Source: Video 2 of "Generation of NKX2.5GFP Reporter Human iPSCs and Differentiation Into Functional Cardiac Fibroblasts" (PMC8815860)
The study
The authors use CRISPR-Cas9 to place a 2A-GFP sequence after the NKX2.5 coding sequence in a human induced pluripotent stem cell line (CBiPS5). NKX2.5 is a cardiac transcription factor, and GFP is meant to report its expression. They differentiate the edited cells toward cardiac lineages (CHIR99021, then IWP4) and, separately, toward cardiac fibroblasts.

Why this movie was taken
Videos 1 and 2 are cited together with the brightfield and GFP images of one edited clone, Clone 31, in the basic description of the line. Those images are from day 17 of cardiac differentiation; the same day is likely here but not stated. The file has no caption. The frames look like a single dim, transmitted-light view of a live culture; whether a GFP channel is also present is unsure. No labels, clock or scale bar are visible, and the frame interval is not given. Of 38 frames, only about 15 are distinct.

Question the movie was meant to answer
How do the living cells of this clone look and behave in culture under the cardiac differentiation protocol, and is there any movement or fluorescence, and where?

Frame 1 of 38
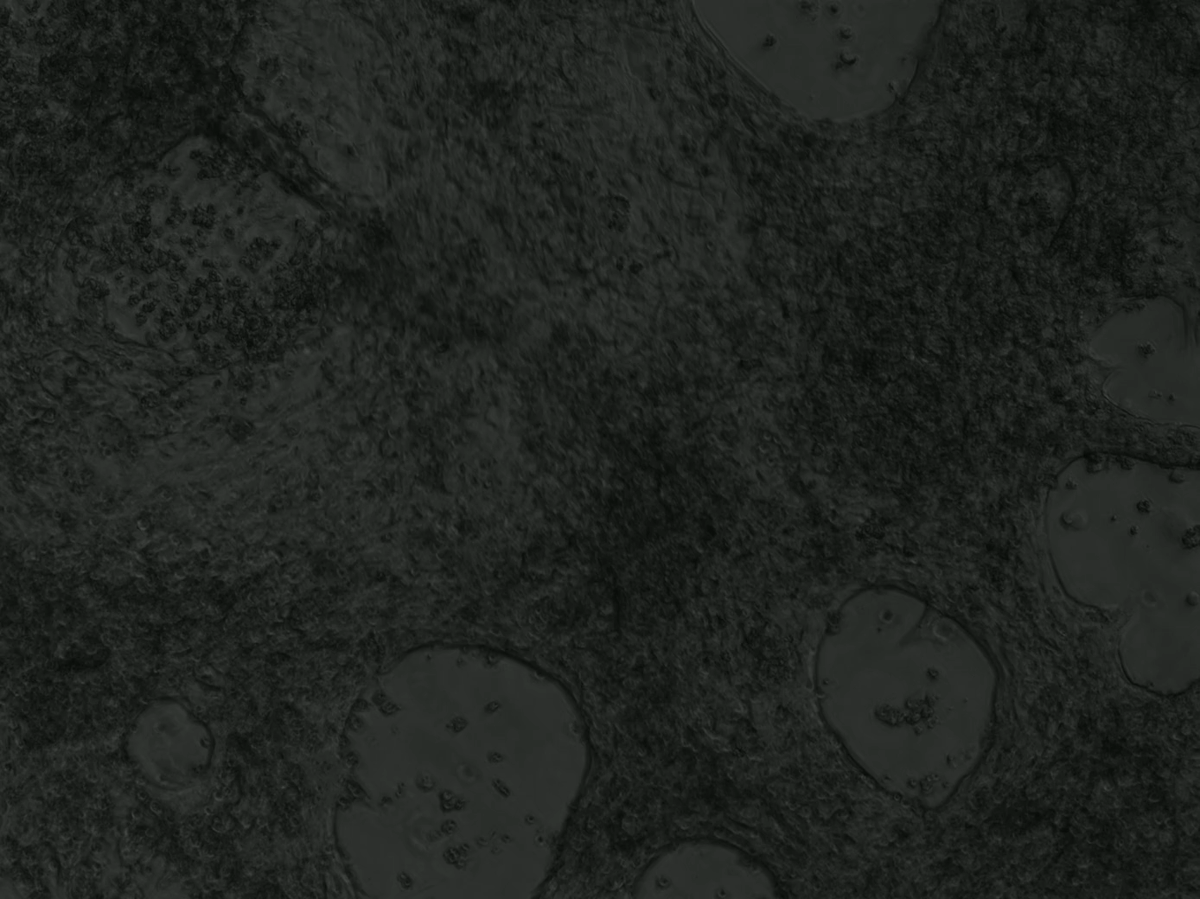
The edited iPSCs have become a dense, continuous cardiac-protocol tissue, several cells thick in places, pulled into broad bands around rounded, cell-free openings. In this protocol CHIR99021 activates Wnt signalling to induce mesoderm, and IWP4 then blocks Wnt so that progenitors take a cardiac fate and switch on NKX2.5. The edited locus should make GFP from the same transcript, the 2A sequence releasing it as a separate protein, so the cell reports NKX2.5 while keeping the factor nearly intact.

Contrast here comes from light passing through unstained cells, so darker areas are probably thicker, and cell identity cannot be read from it. The openings have smooth, curved, thickened rims with cells aligned along them, as expected of a sheet under tension that has retracted from the substrate; patchy death or incomplete coverage could also have begun them. Rounded cells and clumps lie in the openings and crowd one thinner patch, probably dead or shed cells, which are common in this differentiation.

In other iPSC cultures, cardiomyocytes at this stage couple through gap junctions and contract spontaneously, tugging on neighbouring tissue. One frame cannot show whether this sheet beats, and no distinct GFP signal stands out. Later frames can test for rhythmic, coordinated displacement and where it occurs.

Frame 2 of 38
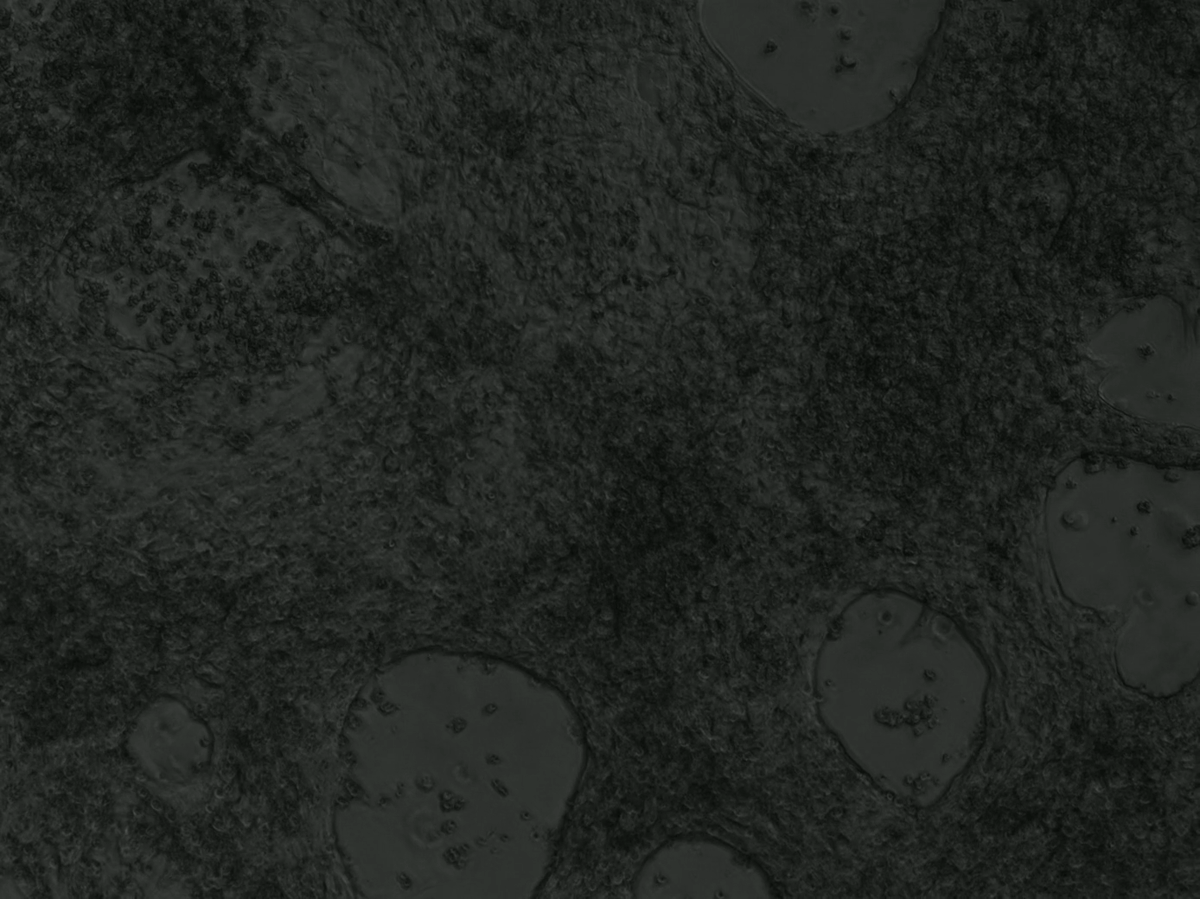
The sheet moves as a mechanically connected tissue, with its largest displacement around the dark strand's end and the central band beside the thin patch. These move steeply down and slightly right, toward the large lower opening, and the strand lengthens by about 4%, while the clumped round cells in the thin patch stay almost still. The upper opening's rim moves the same way. The oval opening narrows because its right rim shifts inward against that flow while its left rim barely moves, so the right-hand tissue is out of step with the centre. Debris in the lower openings keeps its place, so this is tissue deforming over a fixed substrate, not stage drift.

Cardiomyocyte contraction is the probable cause: calcium release would drive sarcomere shortening, and cell junctions would carry the pull into passive neighbours and rims. The central cells were smeared before and are sharp now, consistent with rapid motion or a change in height. Two frames cannot separate shortening from relaxation; a return would support beating over a one-way retraction. No distinct GFP signal is visible.

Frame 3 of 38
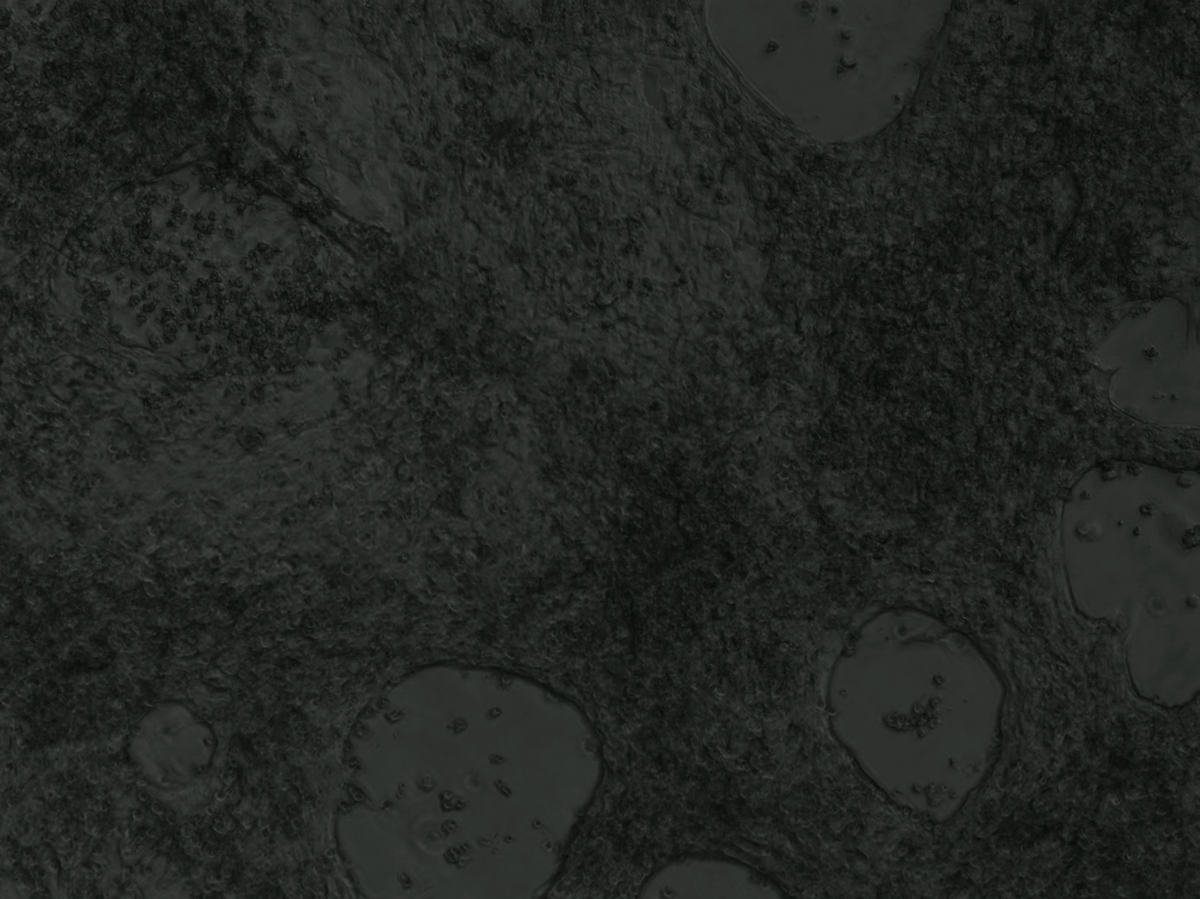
The pull now carries the central and right-hand tissue down and to the right, so displacement is no longer greatest near the strand. The right-hand side has reversed: the oval's right rim and the large opening's right rim, which had drifted to the left, now swing right, while the centre keeps its downward, rightward course. The oval opening shifts bodily with its rim, and the upper and right-hand openings move the same way, while most debris inside them stays put. Both sides of the oval move together with little change in its width, so this stretch of tissue is mostly being carried. The small lower-left opening and the thin patch move much less, so the tissue must deform in between.

A reversal in one region but not its neighbour favours contraction and recoil over steady retraction, although the sheet as a whole has not yet returned. Cardiomyocytes are probably shortening or relaxing at different times in different places, possibly beyond the field. A thin fold inside the oval swings toward the rim, probably a loosely attached cell extension or matrix film. No distinct GFP signal appears.

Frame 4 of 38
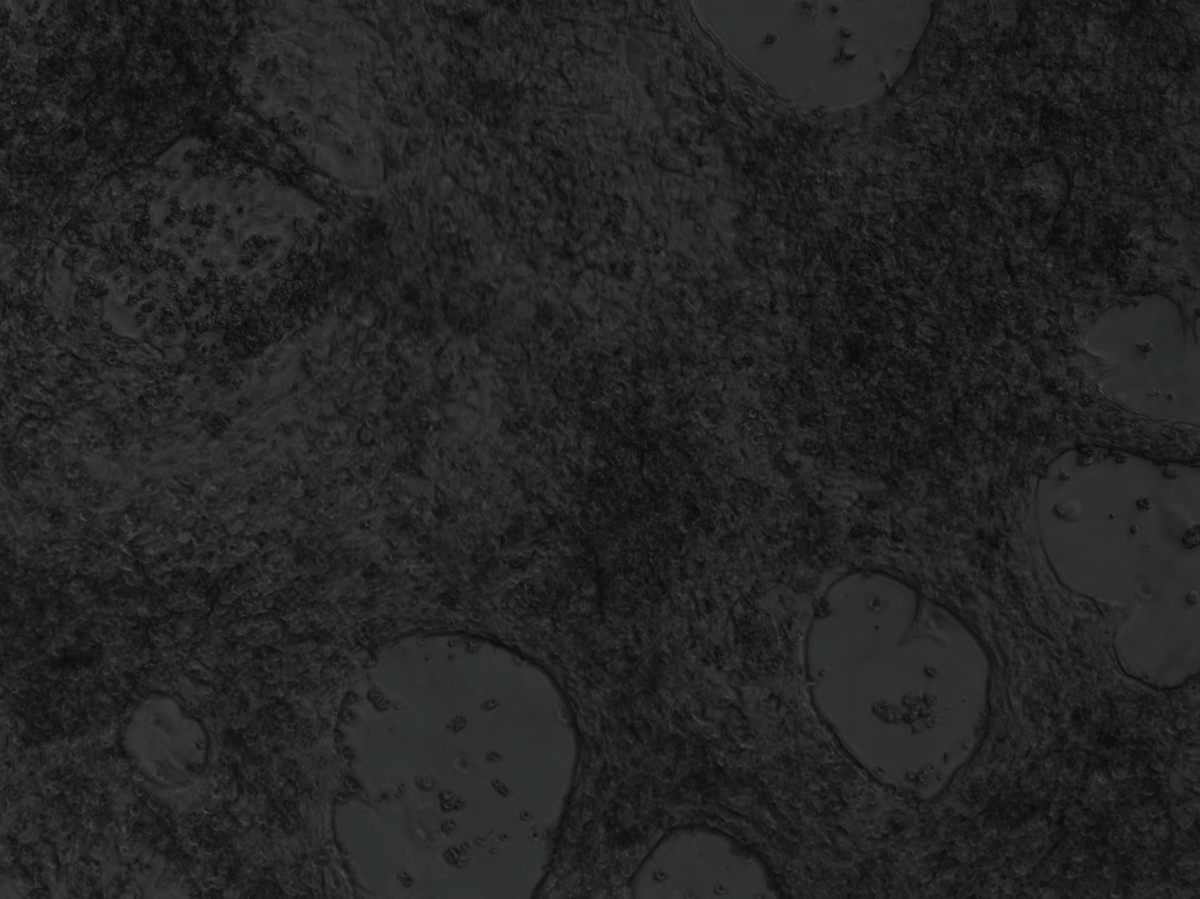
The sheet now reverses its stroke: the central tissue, the end of the dark strand and the upper rim swing up and to the left, past the position they held at the start. The strand's end travels about 4% of the field's width. The oval and right-hand openings travel with it, and the fold inside the oval swings back out from the rim. This return makes one-way retraction unlikely and strongly favours cardiomyocyte beating, although rhythm still needs more cycles.

The large lower opening gains height as its upper rim rises and its right rim moves inward, while its left rim and the debris inside barely move. Tissue along the mobile rims therefore slides over the substrate, with firmer anchorage probably on the left and around the small neighbouring opening.

The dark strand shortens by roughly a tenth, so this stroke probably includes active shortening along it, although recoil of a strand stretched beforehand would look the same. The thin patch shrinks as its edge beside the strand's end is drawn in: round cells pile up against that edge, while most of those farther inside hold still. The patch is probably an opening floored with dead or loosely attached cells, over which the surrounding tissue slides. No distinct GFP signal appears.

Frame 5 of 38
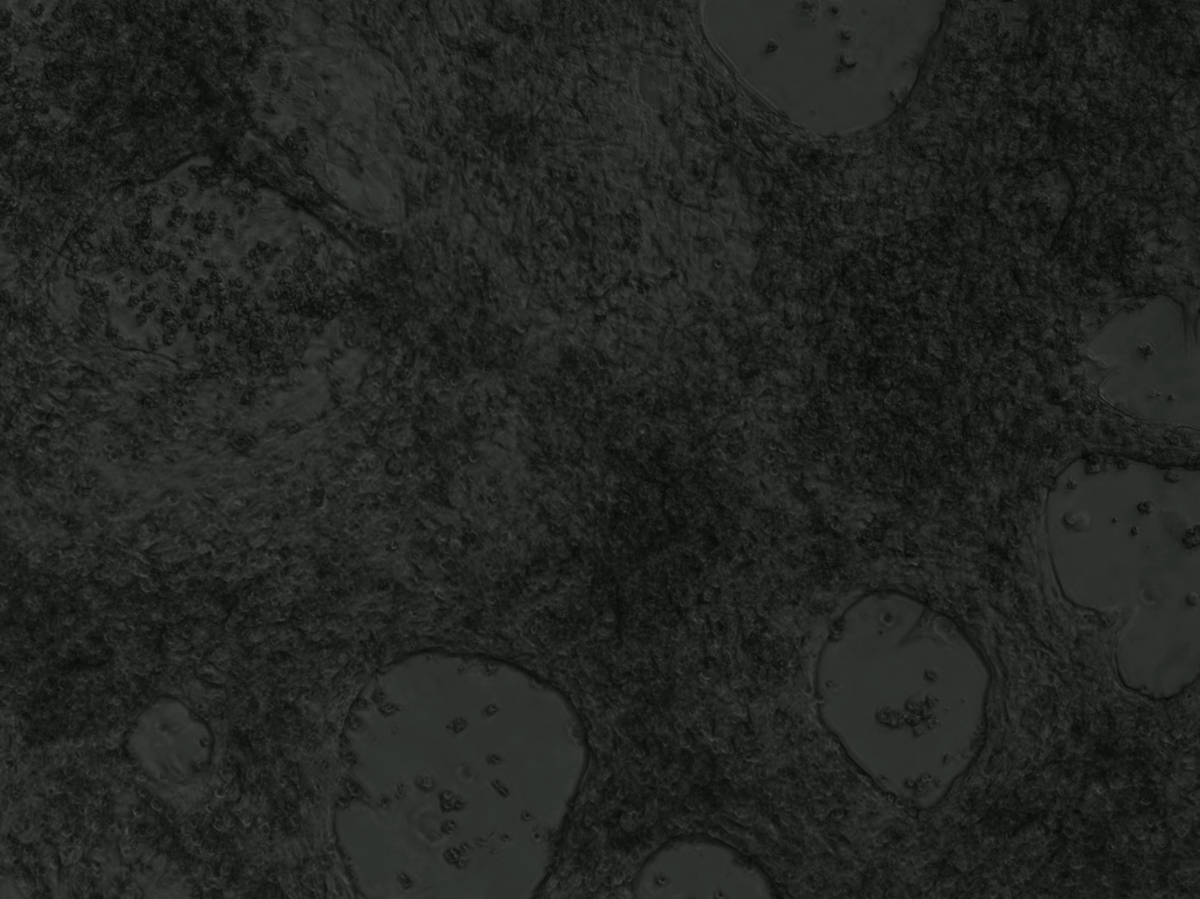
The sheet swings down and to the right again, so the tissue has now gone out, back and out along much the same path. Such repetition is what beating cardiomyocytes produce and slow migration or retraction does not, although the beat rate stays unknown without a frame interval.

Displacement is largest in the central tissue and at the end of the dark strand and fades toward the lower right. The strand lengthens again by about a tenth, and the thin patch's edge draws back so that the round cells crowded there spread out. The oval opening's upper and left rims move inward while its right rim only slides downward, so the opening shrinks and the tissue between the centre and the oval must be compressed along this diagonal. Either cells there are contracting, or a contraction toward the upper left has ended and the stretched strand is relaxing.

The large lower opening loses the height it gained as its upper rim descends, while its left rim and debris hold still, again pointing to firmer anchorage there. Central cells, smeared before, are sharper, perhaps because the tissue has slowed or returned to focus. No distinct GFP signal appears.

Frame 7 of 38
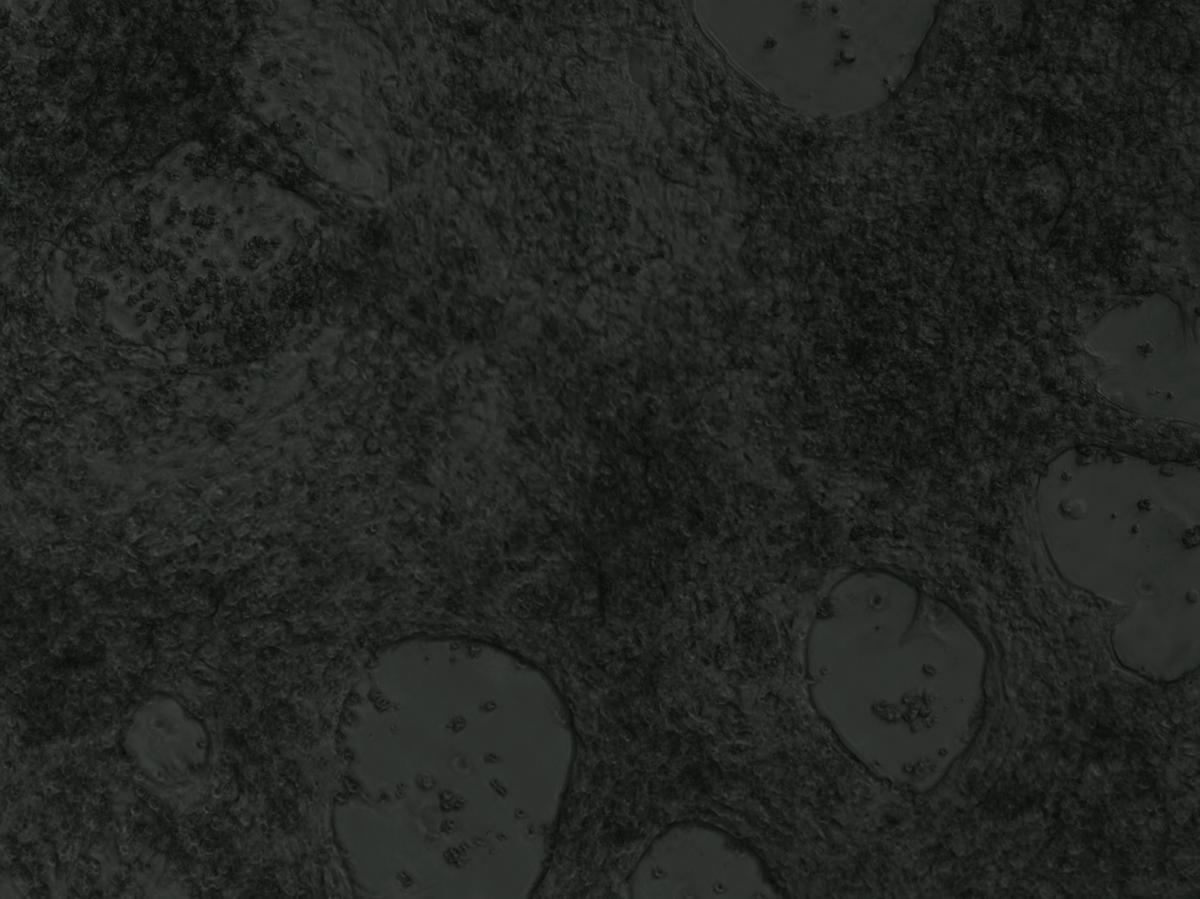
The sheet does not turn all at once. The oval opening and right-hand tissue finish a downward, rightward swing while the strand and centre are almost still, and then the whole sheet makes a larger stroke up and to the left. This is the second return along roughly the same path, strengthening the case for repeated cardiomyocyte beating, although the unknown frame interval still prevents a rate estimate.

The oval opening travels with its rim and ends only slightly larger, so its surrounding tissue is mostly carried. The thin patch loses length as its edge beside the dark strand's end moves inward and the round cells there crowd together, as in the earlier return, while those farther inside stay put. The strand itself shortens by about 6%. The shortening tissue is therefore probably the strand and the dense tissue it springs from, with the patch edge pulled passively, though elastic recoil after a pull from the lower right would look similar.

The large opening's upper and right rims shift while its left rim, debris and the small neighbouring opening barely move, again supporting firmer anchorage there. No distinct GFP signal is visible.

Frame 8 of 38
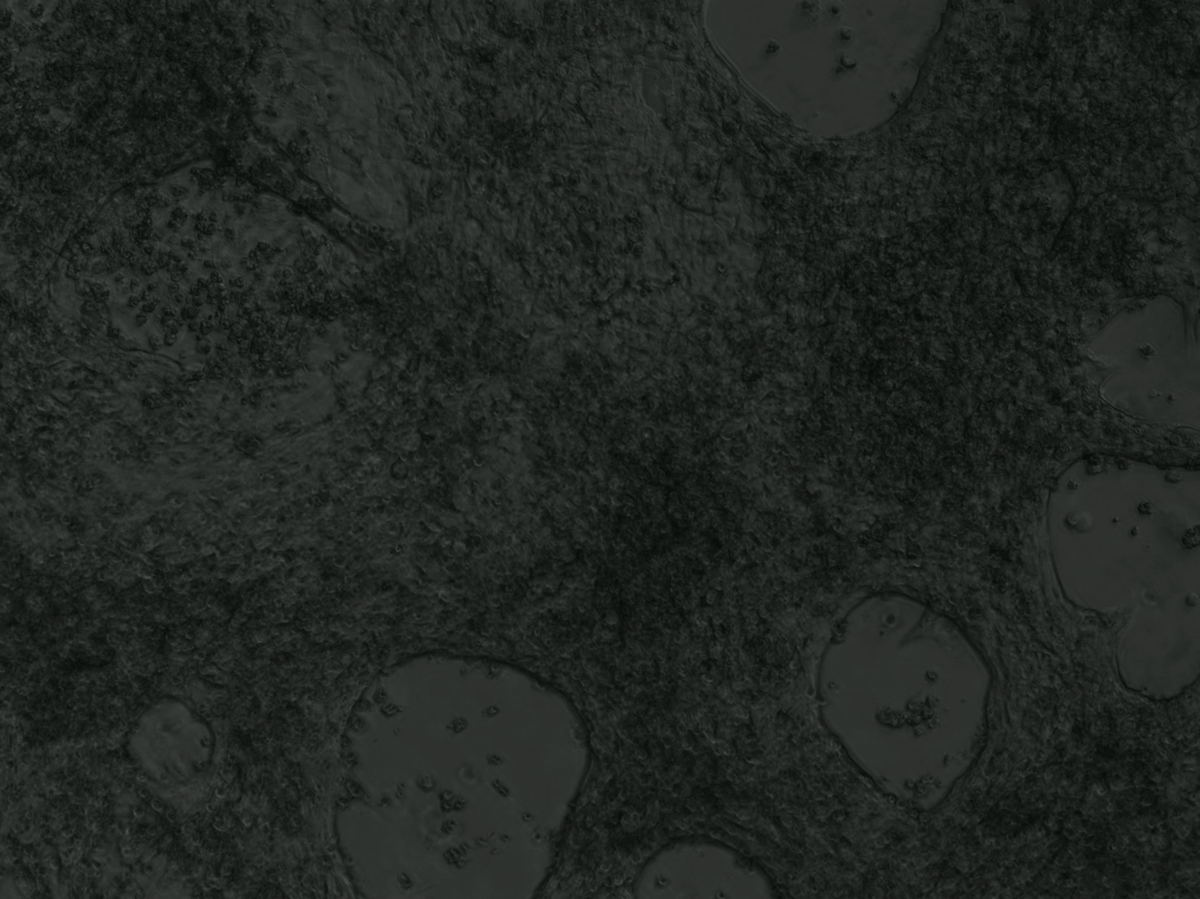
The sheet swings down and to the right again, so each upward, leftward stroke seen so far has been followed by a return. This alternation adds to the case for cardiomyocyte beating. The dark strand's end and the central tissue move farthest, and displacement falls off toward the lower right, where the oval opening's right rim slides downward with little sideways shift and the opening shrinks slightly.

The dark strand lengthens by about 8%, the thin patch regains its length and the round cells at its edge spread out, so the earlier shortening was reversible deformation, not lasting retraction. One reading is that cardiomyocytes in and around the strand contracted and have now relaxed, letting the stretched tissue recoil. Central cells are sharper than before, as they were after the earlier swing this way, which suggests slower movement near rest, although a height change would also sharpen them. Contraction toward the lower right could produce the same pattern.

The large opening widens as its right rim moves outward but loses height as its upper rim descends, while its left rim and debris again hold still. No distinct GFP signal appears.

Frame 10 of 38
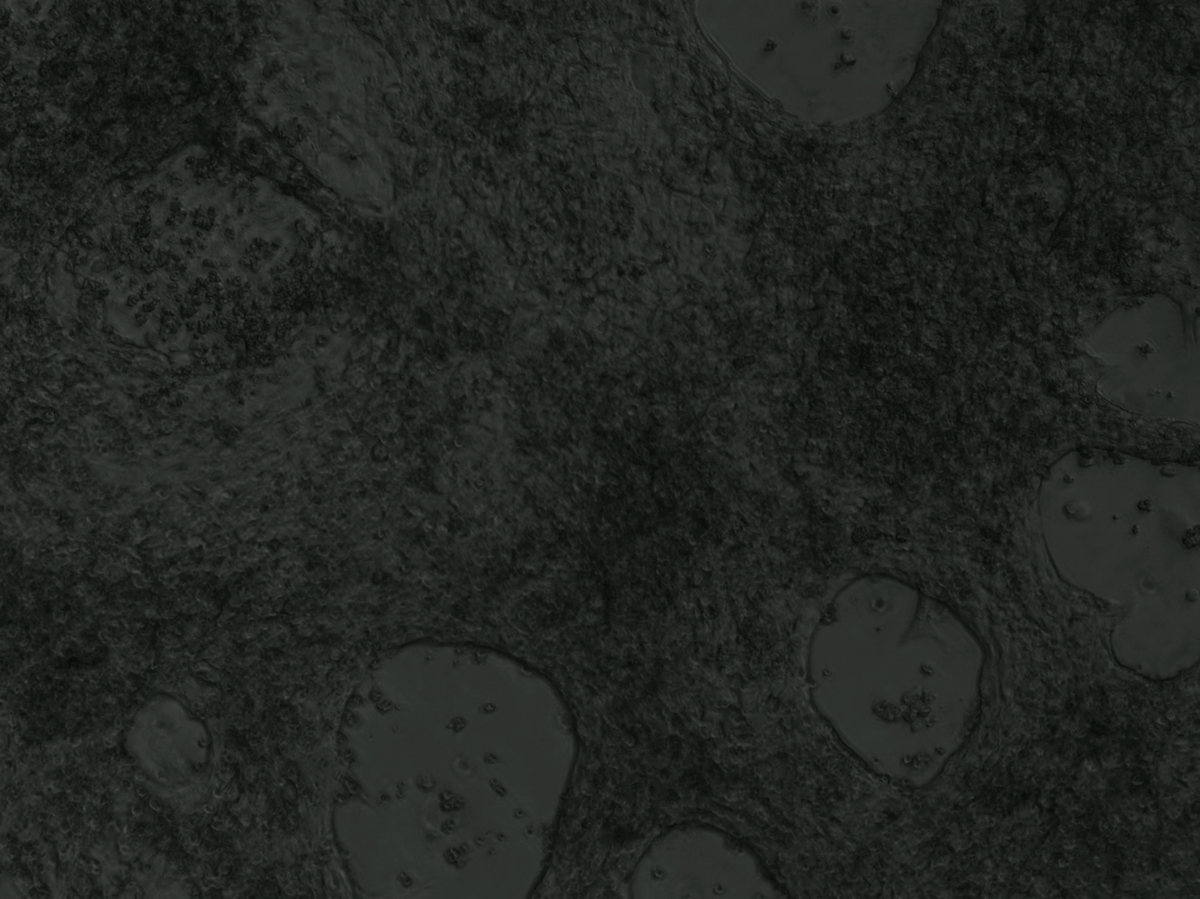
The sheet turns in sequence: the strand and central tissue are already heading up and to the left while the oval opening's right rim and the lower-right tissue still swing rightward, and then the whole sheet follows up and to the left. This is the third return along this path. Returns have been caught every three frames, as expected of periodic cardiomyocyte beating. Each catch finds the strand's end farther from the upper-left extreme than the last, so the beat probably does not last exactly three frames; without the frame interval this gives no rate.

The swing has an order. The oval opening's upper and left rims had already moved down and to the right; its right rim follows later, briefly widening the opening before the whole rim swings back. The same lag is consistent with the previous cycle and suggests displacement passing from the strand region toward the lower right, favouring an upper-left source, although uneven anchorage could also cause it, and a beat much faster than the frame rate could make the order appear reversed.

On the return, the thin patch shortens and the round cells at its edge crowd again, so this deformation is tied to the upward, leftward stroke, probably active contraction near the patch. The fold inside the oval swings out from the rim, while the large opening's debris stays put. No distinct GFP signal appears.

